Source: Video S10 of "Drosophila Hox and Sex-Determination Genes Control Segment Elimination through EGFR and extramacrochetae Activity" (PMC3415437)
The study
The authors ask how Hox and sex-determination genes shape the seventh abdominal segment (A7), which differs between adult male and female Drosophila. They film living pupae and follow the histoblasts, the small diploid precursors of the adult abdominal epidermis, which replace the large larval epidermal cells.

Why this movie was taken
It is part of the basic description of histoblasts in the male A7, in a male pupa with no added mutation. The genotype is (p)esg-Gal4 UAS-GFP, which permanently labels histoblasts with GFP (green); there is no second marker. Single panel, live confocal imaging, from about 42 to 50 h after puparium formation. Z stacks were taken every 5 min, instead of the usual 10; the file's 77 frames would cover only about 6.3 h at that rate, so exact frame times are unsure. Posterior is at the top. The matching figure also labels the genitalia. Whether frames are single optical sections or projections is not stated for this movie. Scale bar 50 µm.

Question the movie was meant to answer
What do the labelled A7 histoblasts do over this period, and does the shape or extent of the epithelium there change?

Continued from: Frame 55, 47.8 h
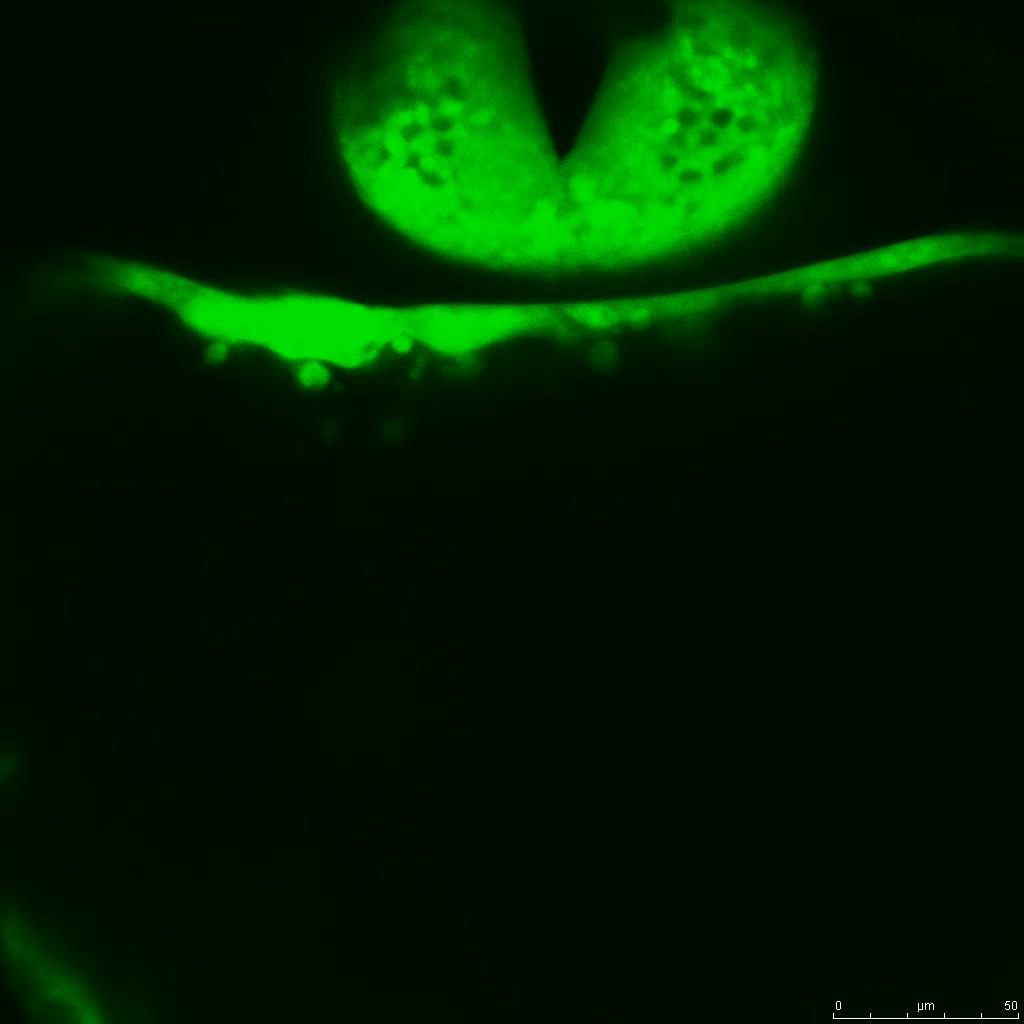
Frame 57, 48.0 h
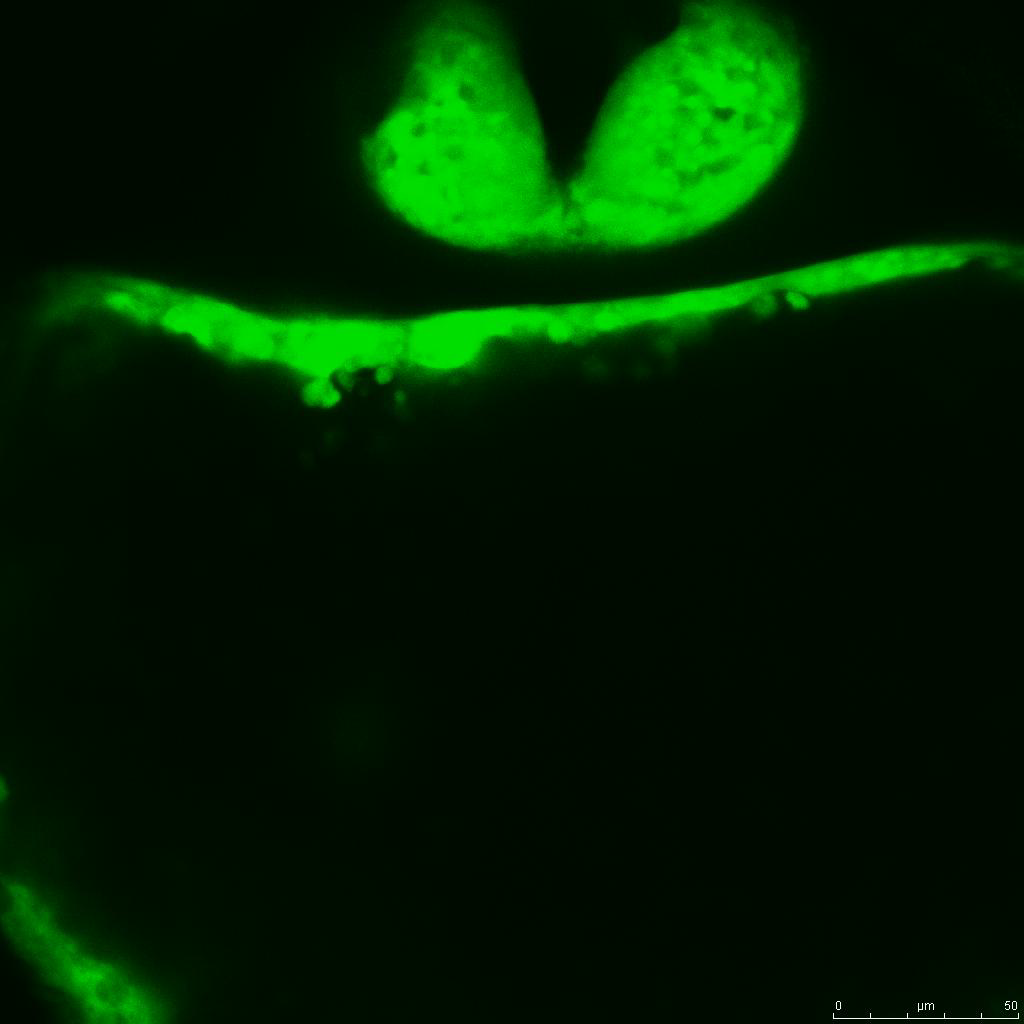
Histoblasts probably continue to leave A7 and break up beneath it. A labelled body about 8 µm wide, already against the inner face of the lateral lobe at 47.8 h, hangs slightly deeper at 47.9 h and by 48.0 h has become a cluster of two or three smaller beads. Because it holds nearly the same place along the sheet, this is probably one body followed through successive frames, and it favours fragmentation of a dying cell. Beside it, small labelled specks ring a dark space about 10 µm wide. This could be a haemocyte taking up fragments, but neither death nor engulfment is marked.

The gap to the genital lobes returns from about 7 to 13 µm by 47.9 h, close to its value before 47.8 h, as the lobes regain their notched outline. That supports refocusing as the cause of their apparent approach at 47.8 h. The more compact middle lobe may have the same cause. The sheet remains continuous across the imaged plane.

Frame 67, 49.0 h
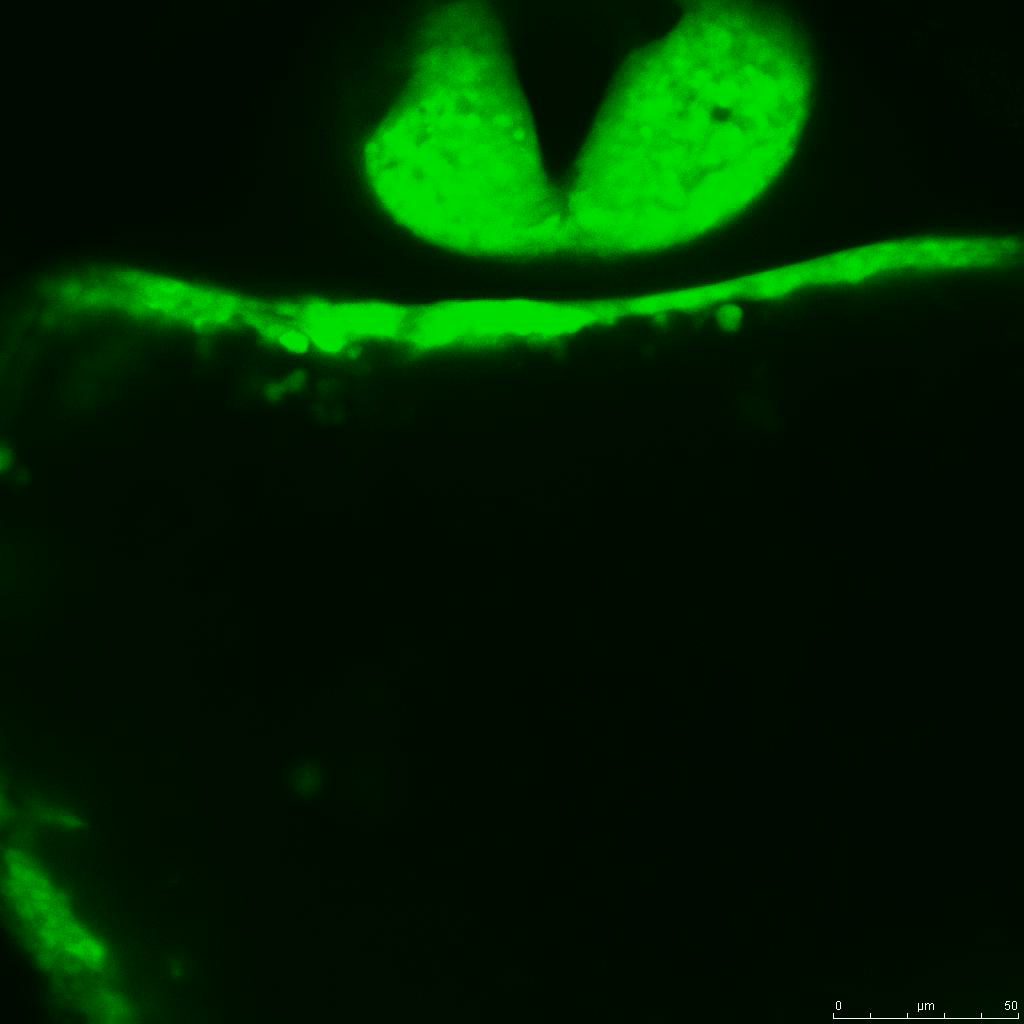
Material keeps leaving A7 toward the body cavity, while some of it also travels along the sheet, which strengthens the case that motile cells carry some of the label. Under the lateral lobe, the beads look like one rounded body about 7 µm wide at 48.2-48.3 h, tethered to the inner face, so my earlier reading of simple fragmentation is weakened. After nearly fading at 48.5 h, a similar body lies clear of the sheet by 48.7 h amid fainter beads, then a beaded remnant remains. Release of a histoblast fits, though identity across the fade is uncertain. Under the thin arm, a body moves about 12 µm along the sheet from 48.6 to 48.9 h while lying 11-19 µm deep. At 49.0 h a brighter one lies almost against the sheet a further 8 µm along. If it is the same body, it has returned, as a mobile phagocyte could; that step rests on two frames.

The middle lobe's compact bulge spreads into a flatter slab about 50 µm long, perhaps as histoblasts rearrange or leave. The sectioned area of the central sheet falls by nearly a fifth from 48.0 h and its gap to the genitalia narrows from about 13 to 10 µm, although a focal change could contribute. The sheet stays continuous.

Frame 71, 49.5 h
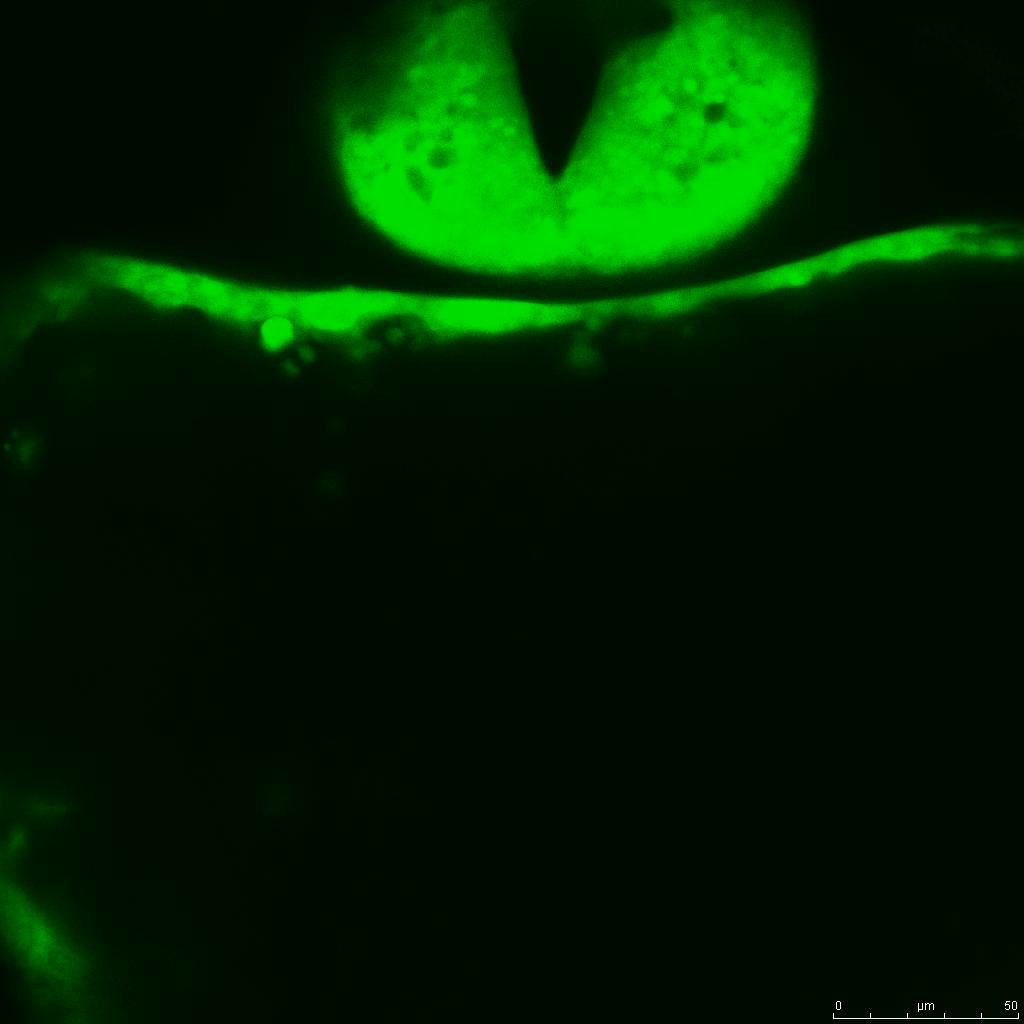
Histoblasts probably keep leaving A7 inward, and the clearest sequence is now where the middle slab meets the thin arm. The inner face there is ragged at 49.1 h, carries a cluster of beads at 49.3 h and a rounded body about 9 µm wide at 49.4 h. By 49.5 h a fainter body hangs roughly 10 µm below the sheet and slightly farther along. If it is the same body, this fits delamination, though a GFP-loaded haemocyte letting go would look similar.

Under the lateral lobe, a very bright round body about 9 µm wide appears against the inner face at 49.5 h, beside smaller, dim beads. It could be a rounded, dying histoblast, but it cannot be traced back. A new dark bay holding a labelled speck opens nearby, again suggesting a haemocyte with engulfed label.

The slab's thickness and the genital gap alternate between frames, probably through focus, so the flattening I linked to cell loss at 49.0 h is weakened. The sheet stays continuous and does not shorten.

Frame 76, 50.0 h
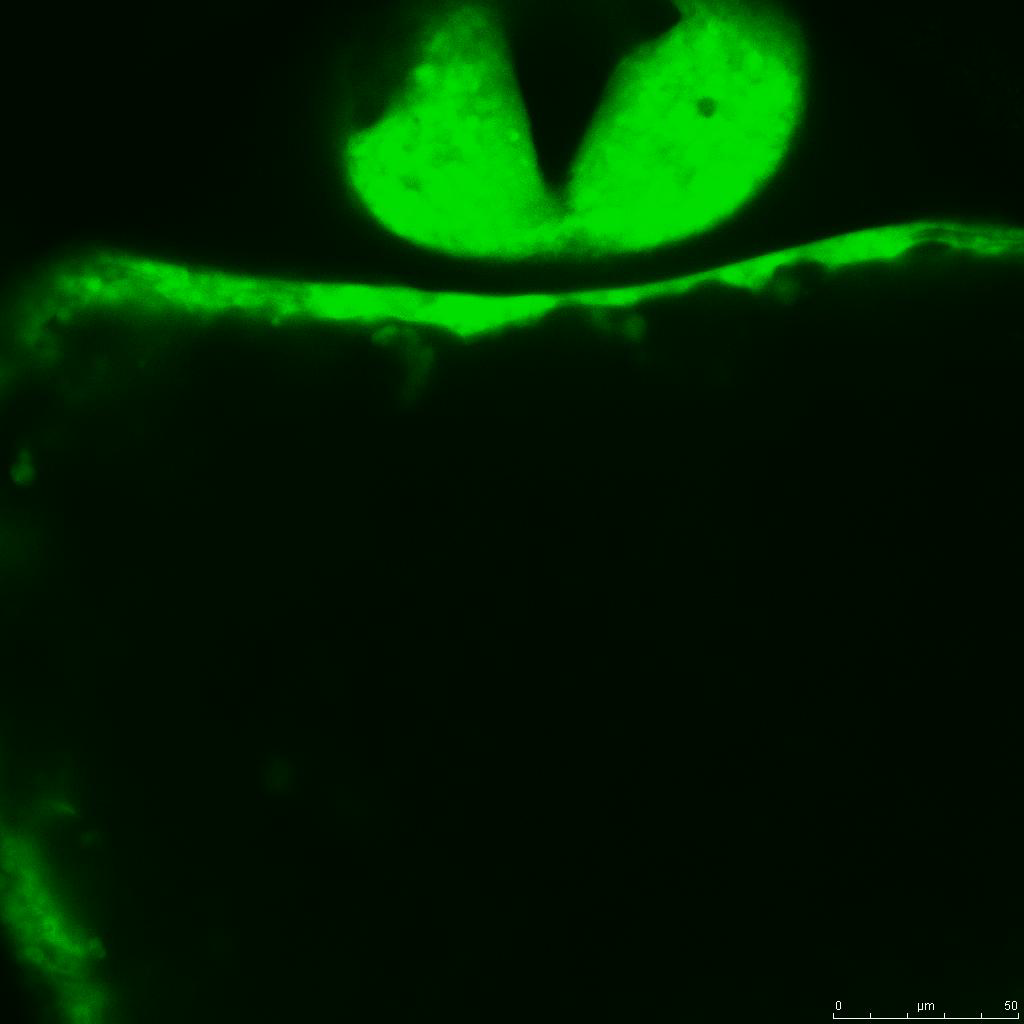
Histoblasts probably continue to die and leave the layer from its inner face. The very bright rounded body under the lateral lobe becomes irregular at 49.6 h, is a cluster of small beads by 49.7 h, and leaves only one small separate bead at 49.8 h, which is gone by 49.9 h. This fits a dying cell fragmenting and being cleared, though death and engulfment are unmarked and fragments may leave focus. Where the middle slab meets the thin arm, the loose body sinks from about 8 to 18 µm deep by 49.6 h, then vanishes, supporting inward release.

At 50.0 h a faint hooked profile reaches some 15-20 µm inward under the middle slab, and dark bays scallop the thin arm; both could be haemocytes.

The labelled sheet is now about 9-12 µm thick and follows the curve of the genitalia. Their gap is near 8 µm, down from about 13 µm at 48.0 h in comparable planes, so the two are drawing together. The sheet is still continuous, but that does not show that A7 survives: GFP marks histoblasts of every segment, and in another wild-type male of this study the posterior part of A6 reaches the genitalia by about this time. The tissue left here may be A7, A6 or both.

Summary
Histoblasts replace the larval epidermis and build the adult abdomen, but adult males lack a visible A7. Because *esg*-driven GFP labels the lineage permanently, it shows where histoblasts and their remains go, but not which segment they belong to.

At 42 h the posterior edge of the male abdomen is a continuous labelled layer, probably seen nearly edge-on. By about 45 h it has two lobes up to 25-30 µm deep, and labelled bodies collect beneath it. From about 43.6 h to the end, rounded bodies about 5-10 µm wide repeatedly appear on the inner face, detach, break into beads or fade. This probably reflects histoblasts leaving and dying, with phagocytes clearing some of them. Unlabelled bodies and dark bays press into the sheet from the body cavity side.

The sectioned area of the central sheet peaks near 44.6 h and falls by more than half by 50 h, when the former lobes are about 9-12 µm deep. The signal grows brighter meanwhile, so fading does not explain this; changing focus makes its course uneven. Genital lobes come into view by 44.5-45.1 h, join, and end about 8 µm from the sheet. The layer stays continuous.

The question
Partly answered. Histoblasts most likely leave A7 inward: bodies separate from the sheet at 43.6-43.7 h, 45.6-45.8 h, 46.9-47.3 h and 49.3-49.6 h, and a bright body fragments at 49.5-49.9 h. In another male of this genotype, seen in cross-section from 38 to 44 h, labelled projections also hang inward beneath the sheet. No single cell is resolved crossing the layer here, and neither death nor phagocytes are marked.

The epithelium changes shape, from outward-bulging lobes (45.1 h) to a thinner sheet curved beneath the genitalia (50.0 h). From 45.1 to 47.7 h its outer face moves anteriorly about 20 µm near the middle but only about 6 µm at the thin arm's end, while the pupal case stays still; it then moves partly back as the gap to the genitalia closes. The sheet's length runs around the body and does not show A7's front-to-back extent. In another wild-type male of this study, the posterior part of A6 reaches the genitalia before 50 h, so the layer remaining here may be A6. The movie alone cannot show when A7 disappears.

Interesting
1. Some labelled material travels along the sheet: at 48.6-49.0 h a body moves about 20 µm along it and may return to it, and at 47.5 h an unlabelled profile about 20 µm wide contains a labelled body. Motile phagocytes may visit the epithelium to collect dying cells. Confidence is moderate. Marking haemocytes and fat-body cells in different colours in fast z stacks would test this; ablating each would show whether extrusion depends on them.

2. The layer remains continuous while apparently losing cells at many sites. Neighbours may close each gap as a histoblast leaves, preserving the barrier. Confidence is low to moderate, since single cells are not visible. Death may follow exit rather than cause it: the study describes A7 histoblasts still being extruded when Diap1 blocks cell death. Junction and myosin markers with a caspase sensor would show the order of events.

3. The sheet's outer face moves in step with the genital lobes between 46.1 and 47.7 h, keeping a gap of about 12-15 µm, before the two draw together. Genital movement during rotation, a shared attachment or cell loss could reshape it; a shifting plane could add to this. Confidence is low to moderate. Segment markers in registered full stacks, followed by laser cutting or genital ablation, could separate these possibilities.

